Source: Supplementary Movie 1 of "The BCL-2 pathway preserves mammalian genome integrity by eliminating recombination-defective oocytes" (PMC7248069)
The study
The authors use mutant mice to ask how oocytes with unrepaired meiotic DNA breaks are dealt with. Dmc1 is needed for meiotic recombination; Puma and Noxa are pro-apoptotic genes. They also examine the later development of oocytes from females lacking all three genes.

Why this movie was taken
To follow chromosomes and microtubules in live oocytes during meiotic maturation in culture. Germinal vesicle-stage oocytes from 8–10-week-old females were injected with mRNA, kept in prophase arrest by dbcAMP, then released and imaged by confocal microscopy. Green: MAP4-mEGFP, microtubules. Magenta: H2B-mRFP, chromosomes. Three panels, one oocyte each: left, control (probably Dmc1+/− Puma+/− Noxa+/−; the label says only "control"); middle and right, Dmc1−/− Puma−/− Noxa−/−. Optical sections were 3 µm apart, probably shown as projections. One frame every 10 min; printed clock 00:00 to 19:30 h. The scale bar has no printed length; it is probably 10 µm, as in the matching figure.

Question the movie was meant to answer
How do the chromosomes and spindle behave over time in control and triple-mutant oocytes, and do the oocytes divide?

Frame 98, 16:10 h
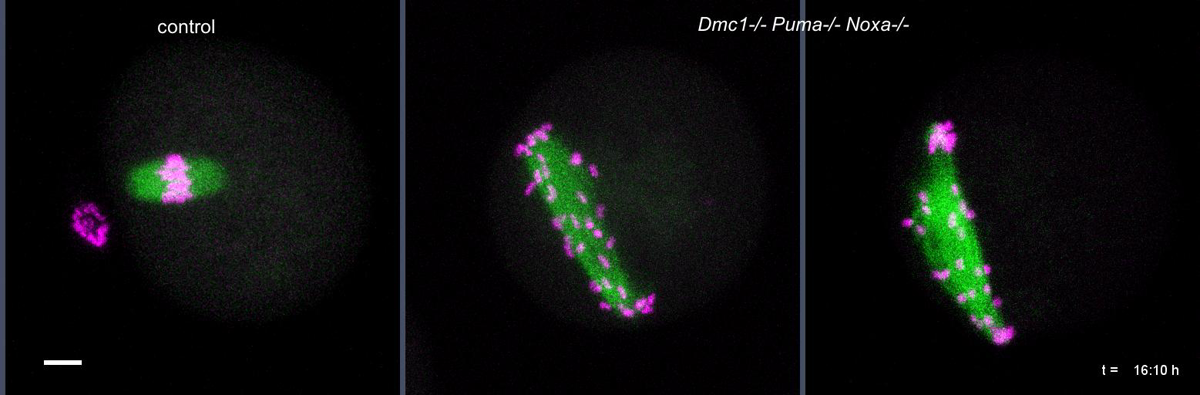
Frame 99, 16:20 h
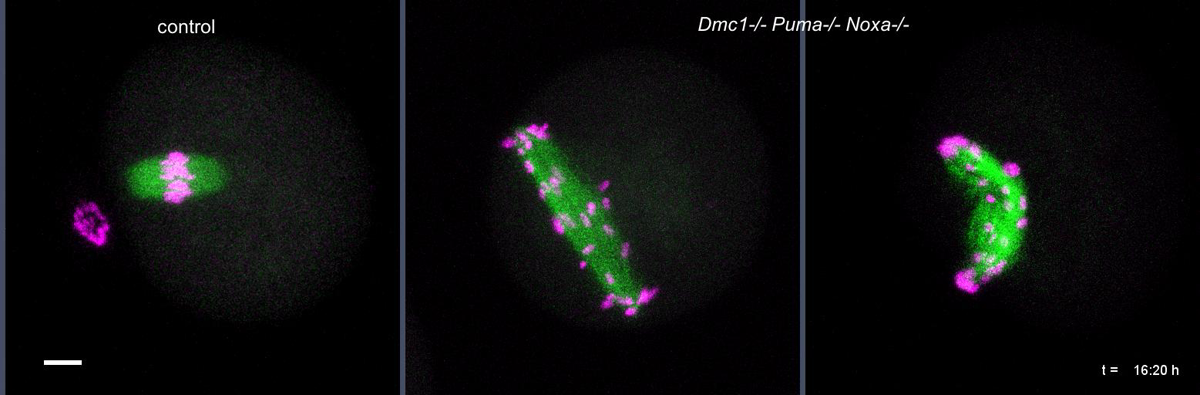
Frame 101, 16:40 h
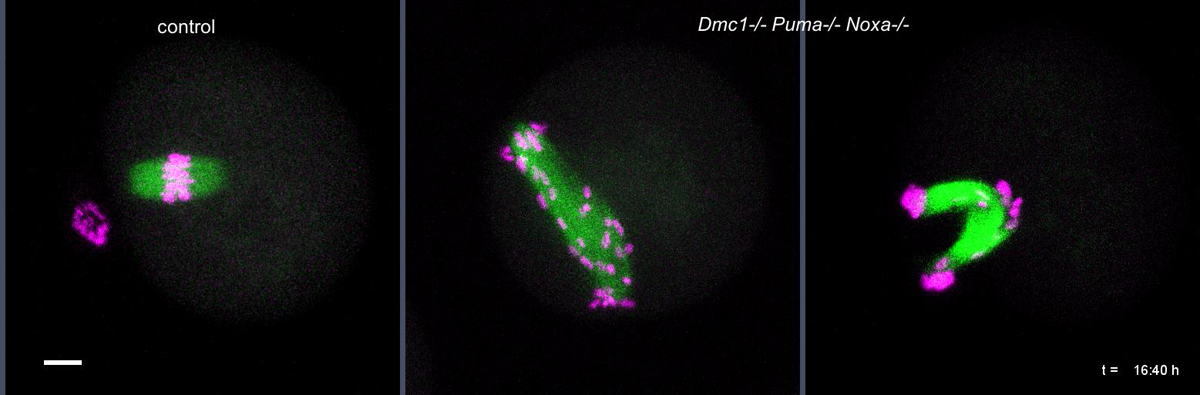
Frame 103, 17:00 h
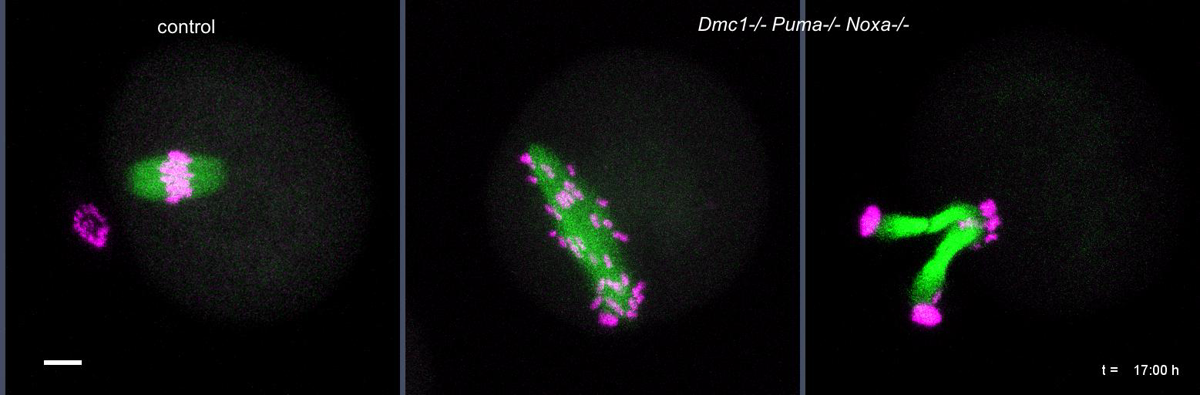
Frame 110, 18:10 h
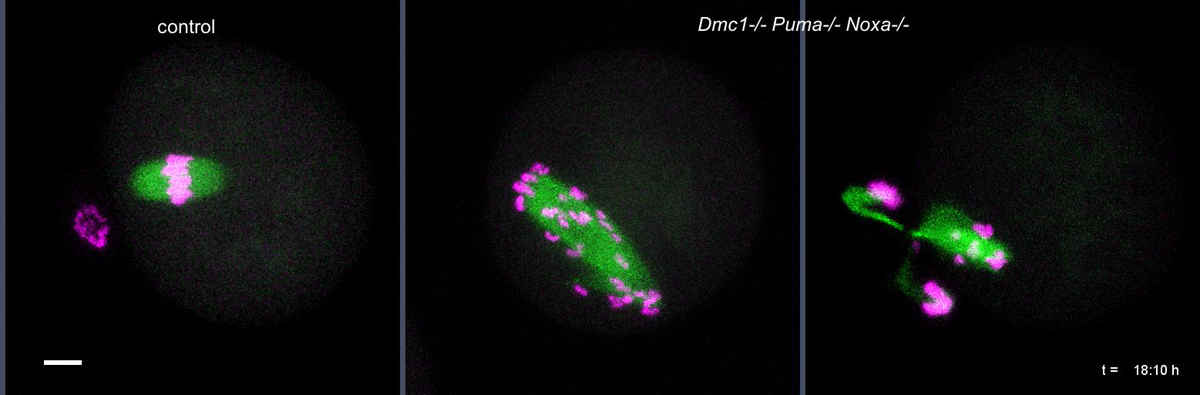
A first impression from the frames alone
The bend behaves like a third spindle pole: possible tripolar anaphase inside a folded bipolar spindle. Frames: H2B resolves into three masses, one on each original pole and one on the outer face of the bend, with nearly clear microtubule arms joining each polar mass to the bend. At least one arm has its own MAP4-poor transverse line (17:00-17:10). The retained chromosomes sit beyond the microtubules on the convex side, not inside a midzone as ordinary laggards would. Inference: each arm acts as a separate anaphase half-spindle pair, with the bend serving as a shared third pole. That pole may come from a split organizing centre or from chromatin- and dynein-driven focusing. This explains the V shape and the narrowing near the bend better than lagging chromosomes alone. The notes treat the bend only as mechanical folding.

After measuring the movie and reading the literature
Mutant egg divides three ways; paper says so
In one recombination-defective mouse egg the long spindle folds into a V as it divides and its chromosomes go to three places, two small bodies outside and the bend inside the egg; the source paper already calls this tripolar anaphase but does not describe how the third pole forms.

What cannot be tested here comes first. The movie has no pole, plus-end, midzone or actin marker, so a true pole at the bend, and the cause of the fold, remain untested. The evidence is one oocyte: 1 of 2 mutants shown, the only one that entered anaphase; the control divides once, in two.

The first reader's description is right. Until 16:10 h (frame 98) the oocyte holds a two-ended spindle about 54 µm long, lying along the cortex, with chromosomes gathered at both tips and many scattered between. Ten minutes later it is bent to 109 degrees, and by 16:40 to 48 degrees, as both tips leave the cell and the middle moves inwards. The chromosomes form three groups of roughly comparable H2B signal, one at each tip and one at the bend, mostly on its convex face. The end state is two bodies outside and one compact spindle inside.

Each arm gains its own narrow MAP4-poor line. The upper one is present in 6 of 6 frames from 17:00, the lower one in 4 of 6, from 17:20; all are deeper than the dips of the unfolded spindle. The control, measured in the same way, has one dip at its single pinch, shallower and broader. Both mutant lines lie at the necks, not at the bend. From the necks MAP4 falls off towards all three chromosome groups, and microtubules fan out to the bend chromosomes. This fits a three-way anaphase better than one midzone at the bend.

Several results cut the other way. The lower line is late. Microtubules run continuously round the bend at first. A few chromosomes lie inside it. Position at the necks means two contracting rings alone could make both lines. MAP4 is clipped in the bend. No bright focus supports a split organizing centre, though MAP4 is not a pole marker. An earlier bulge was on the opposite side, so the third pole may have arisen at anaphase, but frames are 10 min apart.

The paper already reports the core finding: 71% of mutant oocytes that extruded a polar body showed tripolar anaphase, citing this movie, and Fig. 3a shows this oocyte in its V. Supplementary Fig. 3 adds long spindles but no panel on three-way division. The nearest other paper opened, on Hfm1-null oocytes, has parallel spindles and multiple polar bodies without a third pole. What is left is a suggestion from one cell, that a bipolar spindle can become tripolar by folding.

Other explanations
1. Bent bipolar anaphase with laggards only. For: continuous MAP4 band round the bend at 99-102; two-ended at 98. Against: two off-bend lines, a fan to the bend chromosomes, two bodies outside. As a full account 0.15; as the starting state, likely.
2. Third pole already present in metaphase. For: bulging, triangular outlines at 83 and 97, and a 10 min gap at the critical moment. Against: that bulge is on the cortical side, the later pole on the inner side; no third tip at 98. 0.25.
3. The lines are made by two cytokinetic rings and say nothing about polarity. For: they lie at the necks; the control also dips at its pinch. Against: the upper line appears while the arm is still 16 px wide. Midzone and furrow normally coincide. 0.4, compatible with the main reading.
4. Split organizing centre at the bend. No bright MAP4 focus; MAP4 fades towards the bend chromosomes. MAP4 is not a pole marker. 0.1, untested.
5. Projection or clipping artefact. The geometry holds for over 10 frames and ends in separate bodies; no near-identical repeated frames at 95-118. 0.03.

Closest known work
PMC7248069 (source, opened): same oocyte, same name, with a frequency; no mechanism.
PMC11563684 (Hfm1-/- mouse oocytes, opened, text only), the nearest other paper: crossover-defective oocytes, scattered chromosomes, spindles parallel to the membrane, actin caps over both chromosome sets, two or more polar bodies common. Differs: described as segregation to two poles; no third pole or fold in the passages read.
PMC6168559 (Cdk1 and post-anaphase protrusion, passages opened): the spindle is driven into the cortex after anaphase onset; normal bipolar division.
PMC7341875 (Nampt, word search only; abstract): long spindles, deep furrowing; nothing found on a bent or tripolar spindle.
PMC5575028 (tripolar mitosis, human embryos) and PMC10775986 (C. elegans spindle bending): abstracts only.
Left as new: only the route, a two-ended spindle folding into a three-way one, seen in 1 oocyte.

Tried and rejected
First control and lower-arm profiles used hand-drawn lines and left the axis (control from about 56, lower arm at 103); replaced by ridge-following. My earlier 'faint at 104' for the lower line did not survive it. My earlier statement that the control shows no comparable line is narrowed: it has a dip, shallower and broader. Control frames 59-60 are not used (path leaves the spindle). Ridge paths across the whole V at 100-102 cut across the inside of the V; their large dips (98-121) are path artefacts and say nothing about the bend. MAP4 at the core of the bend at 101-104 is clipped. Movie 2 has no spindle signal. The middle mutant gives no second anaphase. Searches found no open paper describing a fold that becomes a third pole in mouse oocytes; absence from this search is weak evidence.

